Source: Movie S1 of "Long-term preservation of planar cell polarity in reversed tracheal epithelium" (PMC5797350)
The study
The authors cut out a short segment of rat trachea (three cartilages long), turn it end to end, sew it back in place, and ask months later whether the changed surroundings affect planar cell polarity in the ciliated lining. Control rats have the segment removed and sewn back without turning it.

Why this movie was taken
It shows the control group, 2 months after surgery. Strips of excised trachea were fixed in a dish and fluorescent microspheres (red) in culture medium were poured on the luminal surface; the beads act as tracers of mucociliary transport. Cells and cilia are not labelled. Two clips appear to play one after the other, labelled "Normal Region" and "Treated Region" (the replaced segment). Recorded at 50 frames/s with a high-speed camera on an upright fluorescence microscope; the frames are marked speed ×0.5. No clock is seen. Scale bar 25 µm. The pharynx and lung sides are not marked in the frames checked.

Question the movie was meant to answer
Do the microspheres move over the surface, in which direction, and how do the two regions compare?

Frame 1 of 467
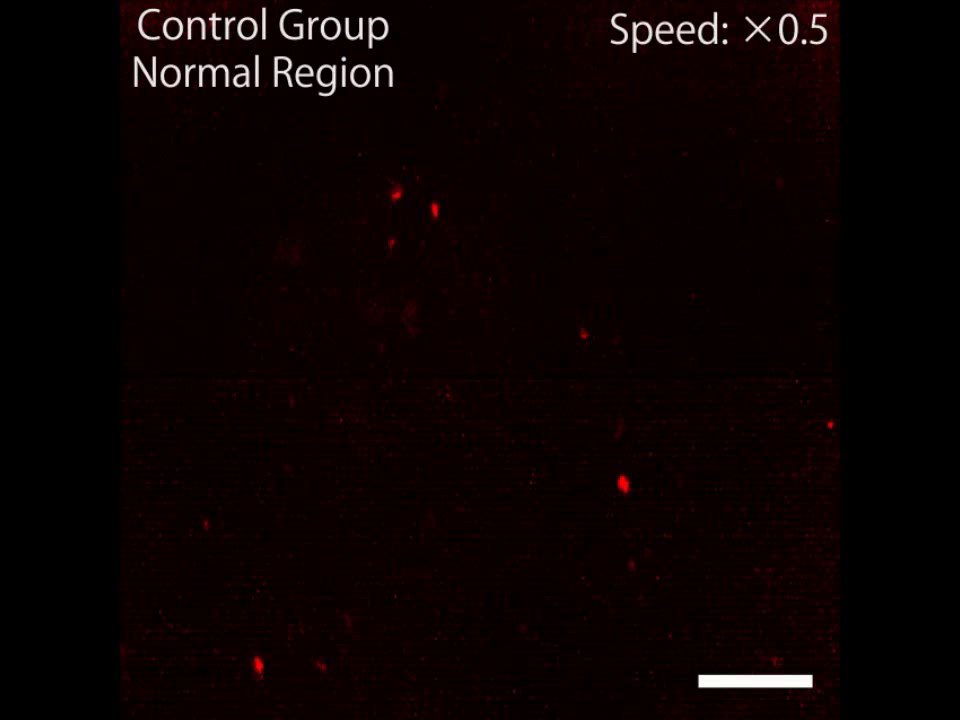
The luminal lining of this rat trachea is a sheet of multiciliated cells mixed with secretory cells, resting on basal cells. From other work, each multiciliated cell carries a couple of hundred motile cilia, driven by dynein and beating many times a second, which sweep fluid and mucus toward the pharynx. A net current needs the cilia to share a beat direction, both within a cell and between neighbours. Planar cell polarity proteins such as Vangl and Frizzled, sorted to opposite cell edges, help align the basal bodies that set that direction.

The microspheres test the output of this machinery. The clip begins in the unoperated region of a control animal, the reference for the segment that was removed and replaced without turning.

The unlabelled epithelium is dark, and a few scattered microspheres lie over a patch roughly 150 µm wide, probably some fifteen or more cells across. Sharp beads sit near the focal plane, while fainter, hazy ones probably lie above or below it in the fluid. Several bright beads are elongated along a similar axis, which would fit movement during the exposure, but paired beads or optics could look the same. One frame therefore establishes neither active beating nor a transport direction.

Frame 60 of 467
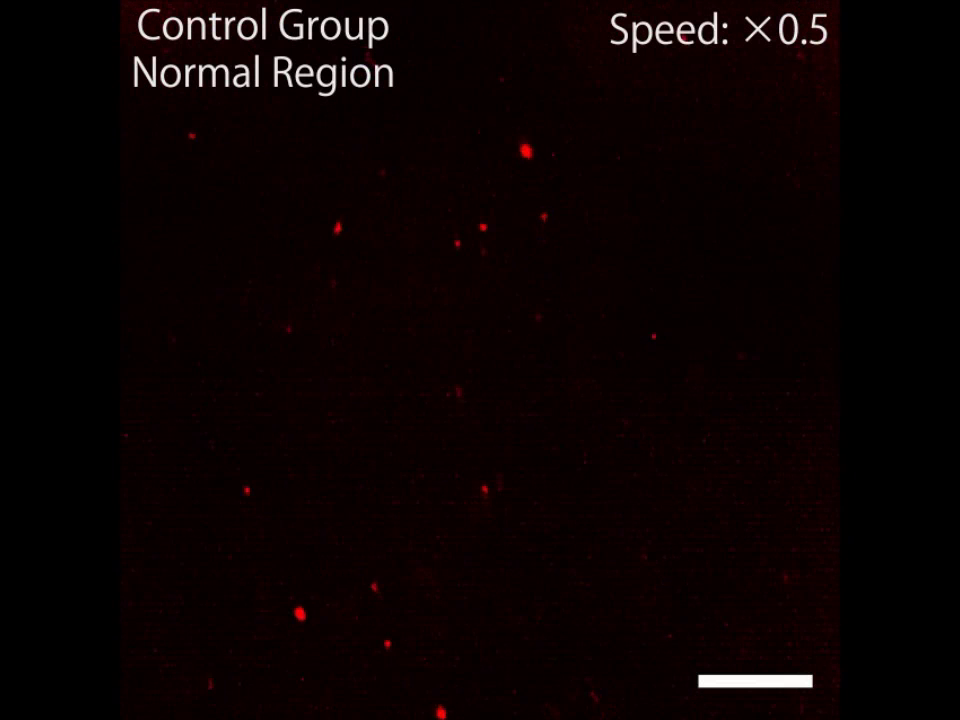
The cilia in this unoperated stretch are probably beating in concert and driving a steady, directional current. The largest microsphere travels about 75 µm in a nearly straight line over this interval, perhaps the length of ten cells, without reversing or circling. Every sixth movie frame repeats the one before, as 50 frames/s played at half speed would give, so the interval lasts about one second and the bead averages roughly 75 µm/s, far beyond what diffusion could give. Other bright beads run in much the same direction at about 50 to 105 µm/s, as expected if neighbouring cells share a beat axis and beads ride at different heights in the fluid. Fresh beads keep entering as others leave or lose focus.

The bead elongation noted earlier lies roughly along this path, which supports blur from movement, though pairs remain possible. Because cilia are unseen, residual flow from pouring the medium is not excluded. With the pharynx side unmarked, the current is directional but cannot yet be called pharynx-ward.

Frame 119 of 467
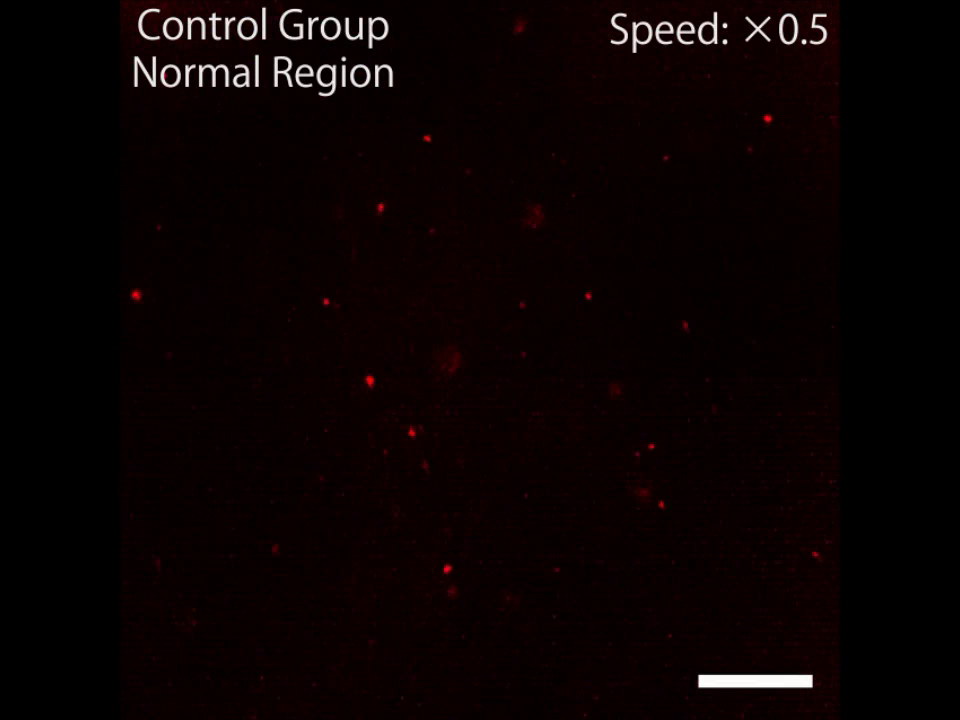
The cilia in this unoperated region are probably still driving a steady, one-way current, but it is slower toward the downstream edge. The largest microsphere keeps its earlier heading for another 35 µm or so at about 60 µm/s, down from 75 µm/s, and leaves the patch midway through the interval. A second bright bead entering from the upstream edge moves along nearly the same axis at roughly 85 to 90 µm/s. Across the beads tracked so far, speeds are near 90 µm/s on the upstream side and near 60 µm/s downstream, across the whole width of the patch. The fluid in focus may lie farther from the cilia downstream, if the lining tilts away, or the cilia there may be sparser or weaker.

New beads replace those carried out, and several are broad and hazy, so the current probably carries beads at several depths. No clearly traceable bead turns back or circles. That persistence favours cilia beating in a common direction, although slow residual flow of the medium could still contribute.

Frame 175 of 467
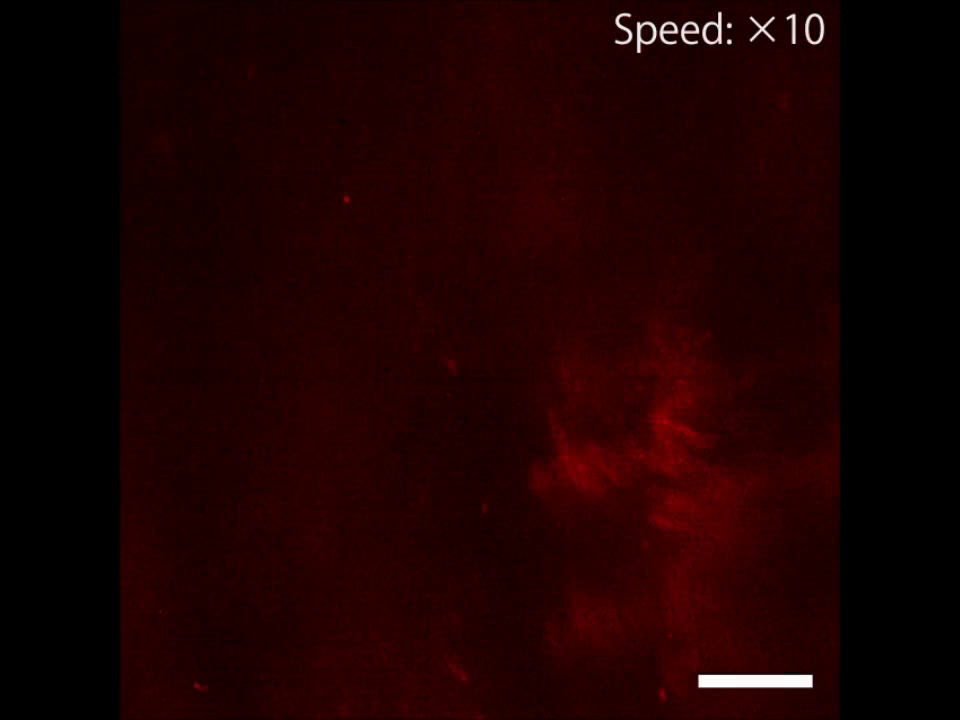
The cilia of the unoperated lining probably keep their current going until the labelled clip ends, with microspheres still passing on the earlier heading. Playback then changes to ×10, and over about two seconds hazy glows sharpen, without moving, into a ring of bright spots about 13 µm across and a two-lobed patch. Focus is therefore probably lowered from the stream onto the lining beneath it, which suggests the beads followed so far rode in fluid above the surface.

The ring and patch hold their places for about six seconds while small beads change places around them, long enough for the earlier current to carry a free bead across the whole field. Attachment to the surface or to stationary mucus would explain it; the ring may be beads stuck to a shed cell or mucus.

The tissue then starts to move as one, in the direction the beads had been travelling, and a feathery, fluorescent surface some 40 to 50 µm across is carried in. Beads trapped in mucus folds or autofluorescent tissue could give it. The view is probably being scanned upstream toward the replaced segment, but without a label this is a guess, and transport there is still untested.

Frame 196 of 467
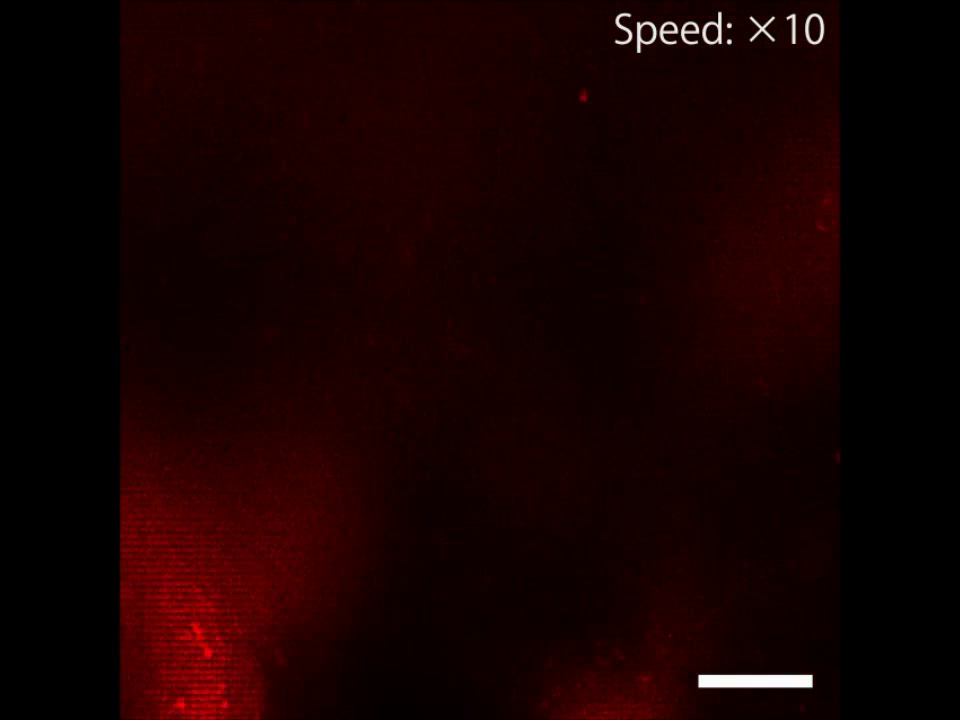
The cilia cannot be judged here, because the lining is being carried under the lens as a stage scan would do. Over what is probably about seven seconds, the feathery surface moves out of view within about a second, in steps near 50 and 27 µm, and the broad, hazy glows that follow all shift the same way, along the axis the beads travelled earlier. Their soft edges fit folds or mucus out of focus better than any change in the cells.

Free microspheres remain in the fluid, many of them streaked along that shared axis midway through. One streak is about 7 µm long, whereas the earlier current would carry a bead only about 1.5 µm in a single 20 ms exposure, so stage movement or frame blending probably adds to it. At that current a bead would also travel tens of micrometres between views, so none can be followed with confidence.

A bright patch with compact spots finally enters, perhaps beads caught in mucus or debris on the lining. It could lie near the healed join, but nothing marks that, and the replaced segment's transport remains untested.

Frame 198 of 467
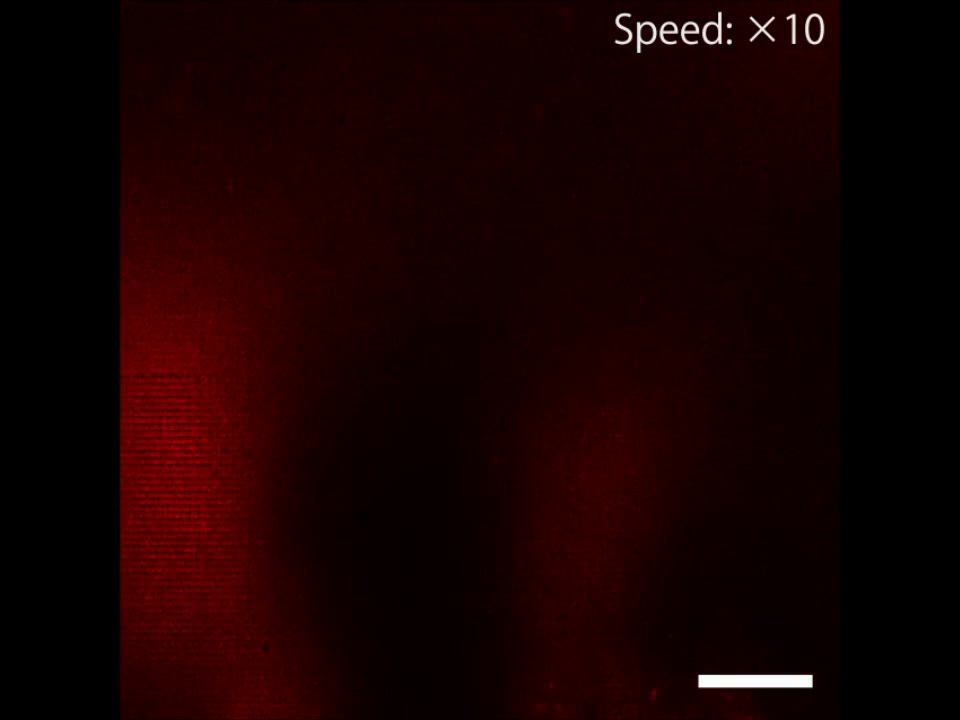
The cilia still cannot be assessed, because the tissue itself is probably being moved under the microscope. Three hazy glows shift the same way, by about 21 and then 31 µm per frame, and largely keep their spacing, as folds or mucus fixed to one lining would during a stage scan. At about a third of a second per frame that is roughly 65 to 95 µm/s, close to the earlier bead speeds, so a mucus sheet carried by cilia is a weaker alternative.

The compact spots in the brightest patch are lost while its broad glow persists. That fits bead-laden mucus or a raised fold leaving the focal plane, with an uneven surface or refocusing as possible causes. The dark gap between the glows could be a valley or the healed join, but nothing identifies it. No free microsphere can be matched from frame to frame, so transport in the replaced segment remains untested.

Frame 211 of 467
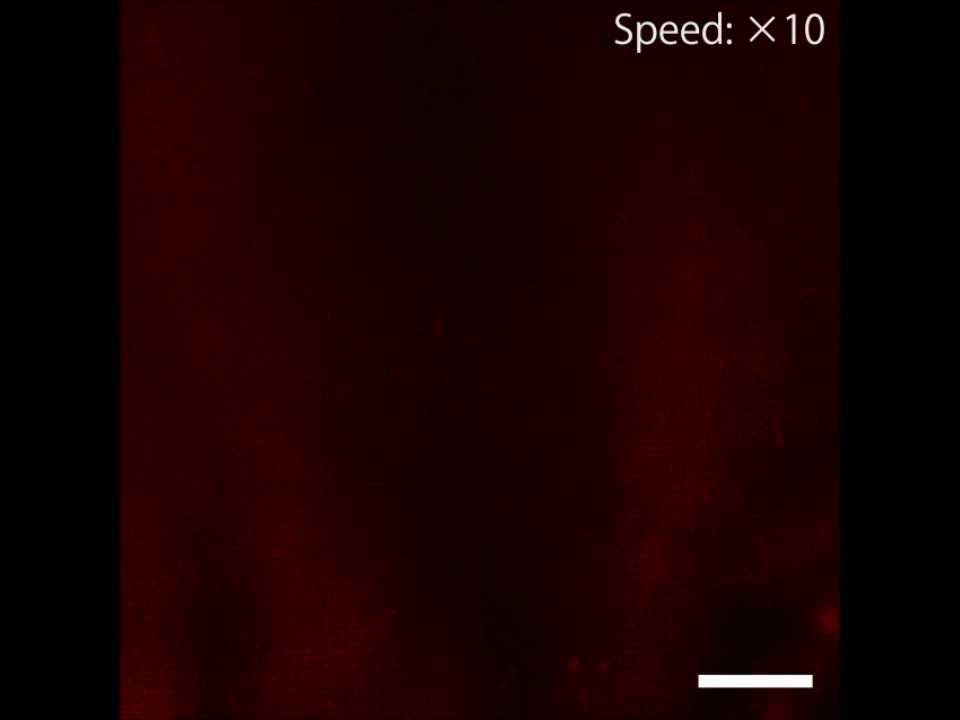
The epithelium is probably still being carried under the lens, so ciliary activity remains unreadable. Early on, the two hazy glows noted before move together by about 45 µm in two frames, and a newly entered bright patch then shifts the same way by roughly 60 µm. Such rigid, shared motion strengthens the stage-scan reading over a cilia-driven mucus sheet. The patch briefly shows compact spots at its edges, probably microspheres caught in mucus or on a raised fold. Its fine striping is a recording artefact, not rows of cilia.

The tissue then fades to a faint, diffuse background for perhaps two seconds before weak glows and a few small spots return. The lining there probably lies farther from the focal plane, in a hollow or a stretch holding fewer beads. A dip at the healed join is possible, but refocusing would look the same. No free bead can be followed, so the replaced segment is still untested.

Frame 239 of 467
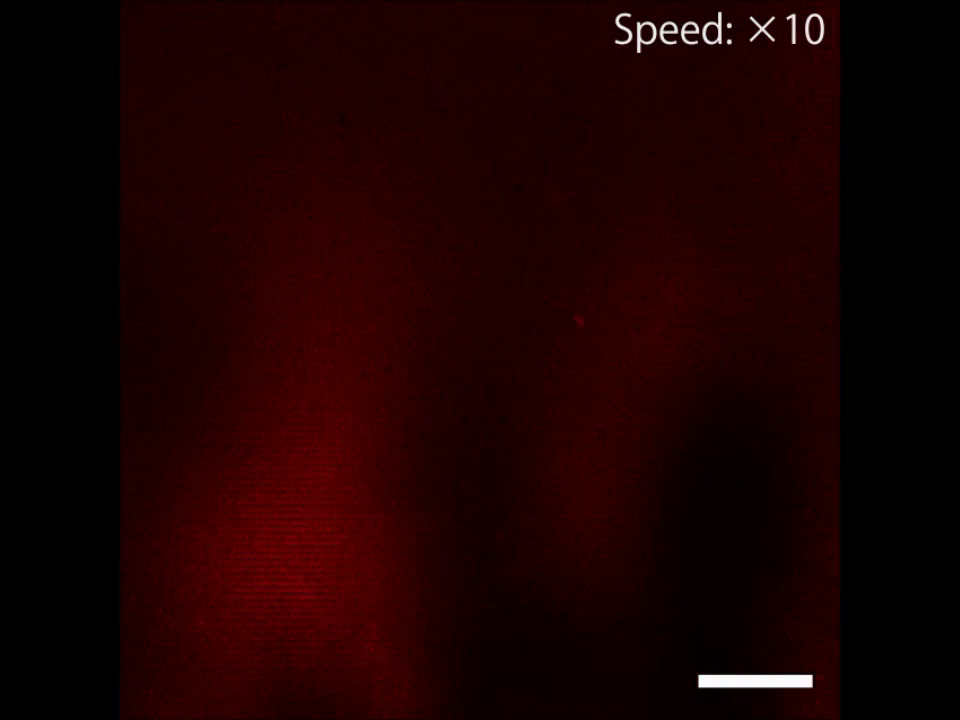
The lining still passes under the lens too fast for its cilia to be judged, always in the same direction, over what is probably about nine seconds of real time. What it shows instead is an uneven surface with cell-sized grain. Early on, a field of closely packed bright bodies, roughly 10 µm across and parted by dark gaps, comes briefly into focus, then gives way to mottled glow dotted with small beads. The size fits single epithelial cells or small groups carrying beads, mucus or autofluorescence, though small mucus islands could look similar.

Later a bright, finely ridged patch about 40 µm wide is carried through, followed by a looser bead-dotted island and then clumps at one side. This patchiness would fit mucus lying in islands, with beads caught in it, over a folded epithelium; from other work, airway mucus often travels as separate clumps or strands rather than an unbroken sheet.

By the end, a broad, spotless glow lies beside a darker gap, probably a fold or mucus out of focus. The few sharp beads cannot be matched between views, so neither their direction nor the healed join can be identified, and the replaced segment remains untested.

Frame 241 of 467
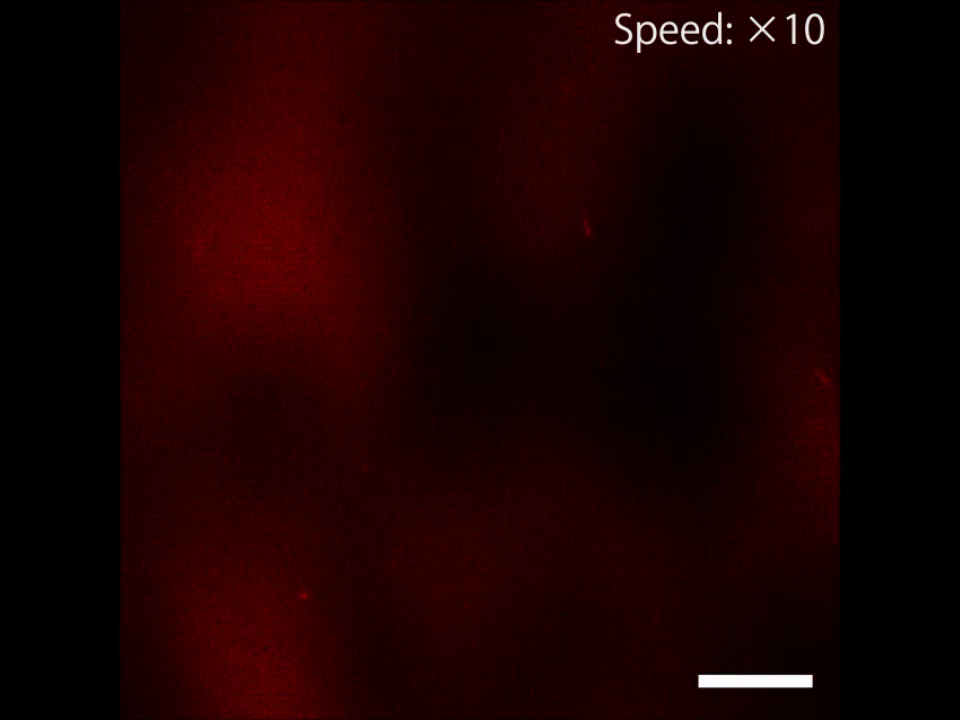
The lining is probably still being carried under the lens, so its cilia remain unreadable. The broad glow and the neighbouring dark gap shift together by about 35 µm in each of two nearly equal steps, as parts of one tissue would during a stage scan. At about a third of a second per frame that is a little over 100 µm/s, faster than almost all the earlier beads. A current acting on loose mucus would more likely stretch or separate the pieces, though a drifting mucus sheet is not excluded.

Behind the first glow, a darker hollow and then a second glow come into view, roughly 90 µm from the first, which fits folds or mucus islands on an uneven surface.

The few sharp microspheres do not keep step with the glows, so they probably float free, or pass through the focal plane only briefly. One streak lies roughly along the shared shift, so its orientation may be stage blur rather than ciliary flow. Transport in the replaced segment remains untested.

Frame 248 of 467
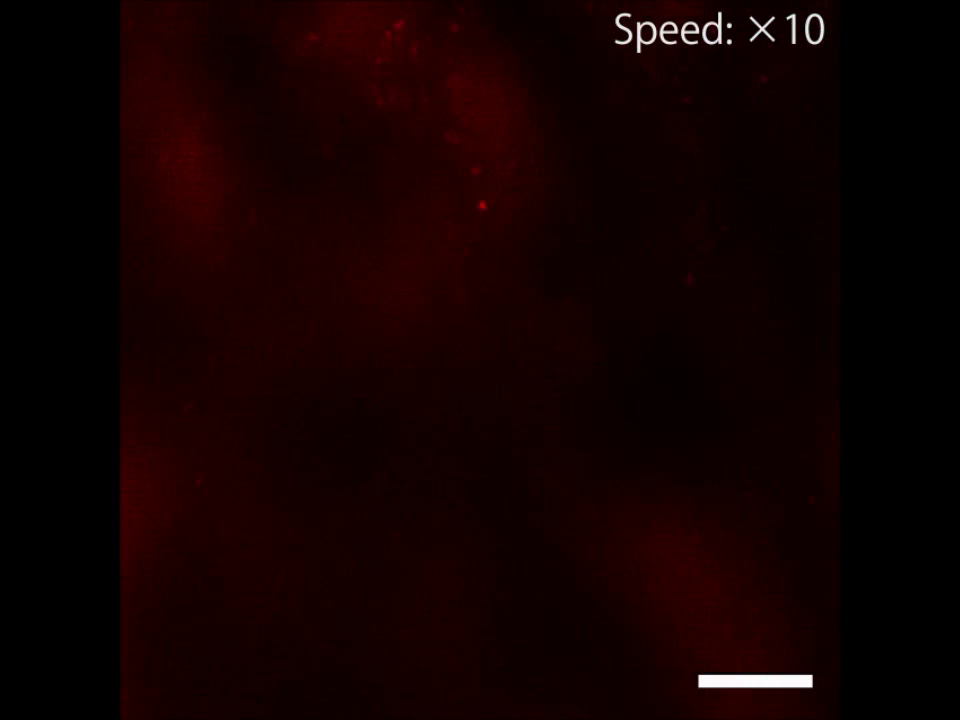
The epithelium is probably still being moved under the lens for a little over two seconds of real time, so its cilia cannot be read. At first the paired glows and dark gap keep shifting the same way, by roughly 30 µm. An elongated microsphere beside the second glow makes this step with it, which would fit a bead stuck to mucus or tissue, unlike the apparently free beads noted before.

The glows then merge into faint haze that keeps moving the same way, about 20 to 40 µm per frame. Clumps dotted with beads sharpen out of this haze on the side toward which the tissue is moving. They do not enter from beyond the view, and the scan does not reverse, so the focus probably reached a nearer surface. The clumps are probably mucus or raised folds that trapped beads. They do not identify the healed join, and the replaced segment remains untested.

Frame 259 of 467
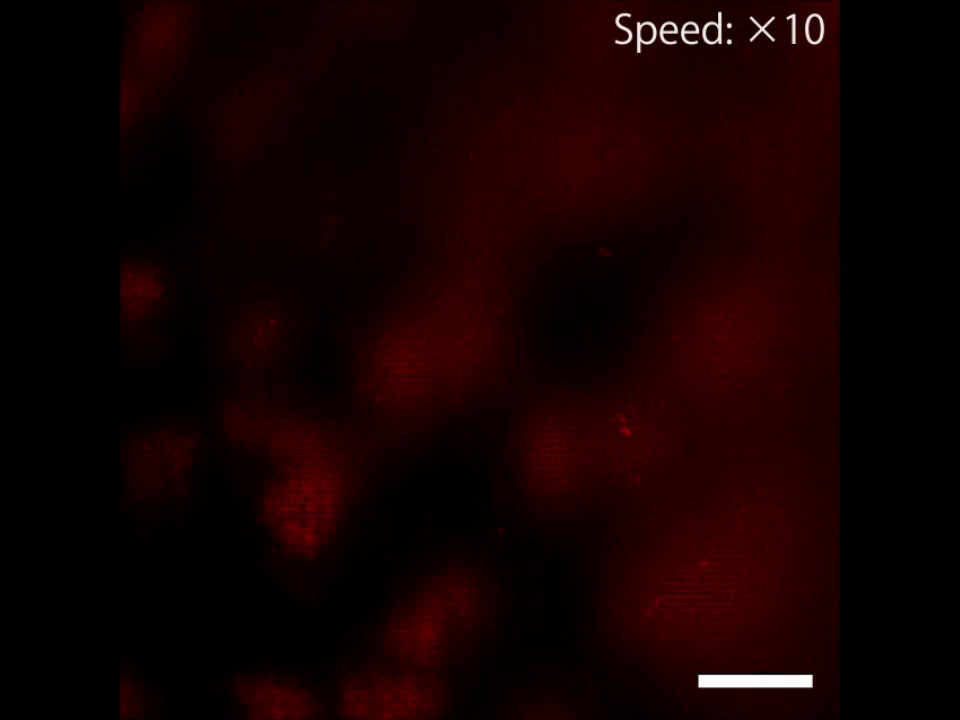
The lining is still carried under the lens for nearly four seconds of real time, so ciliary beating remains unreadable. The bead-dotted clumps first sharpen, then blur into a second or so of haze, probably as the surface leaves the focal plane. A mottled area dotted with beads follows. Then separate granular islands come into view, many about 10 to 15 µm across and the brightest nearly 30 µm long, with very dark gaps between them.

Their size fits single cells or small groups, so bead-laden mucus over some cells, or shed cells that picked up beads, are both plausible. Patchy autofluorescence is an alternative.

In the final step the islands, a rounded dark hollow and a pair of beads all shift by about 40 µm while keeping their spacing, after a step of only 10 µm. That supports an uneven stage scan, and suggests this bead pair is stuck to mucus or tissue. Another bead over the hollow has no clear earlier match and may float free. The dark gaps could be bare or deeper lining, but do not identify the healed join, and transport in the replaced segment remains untested.

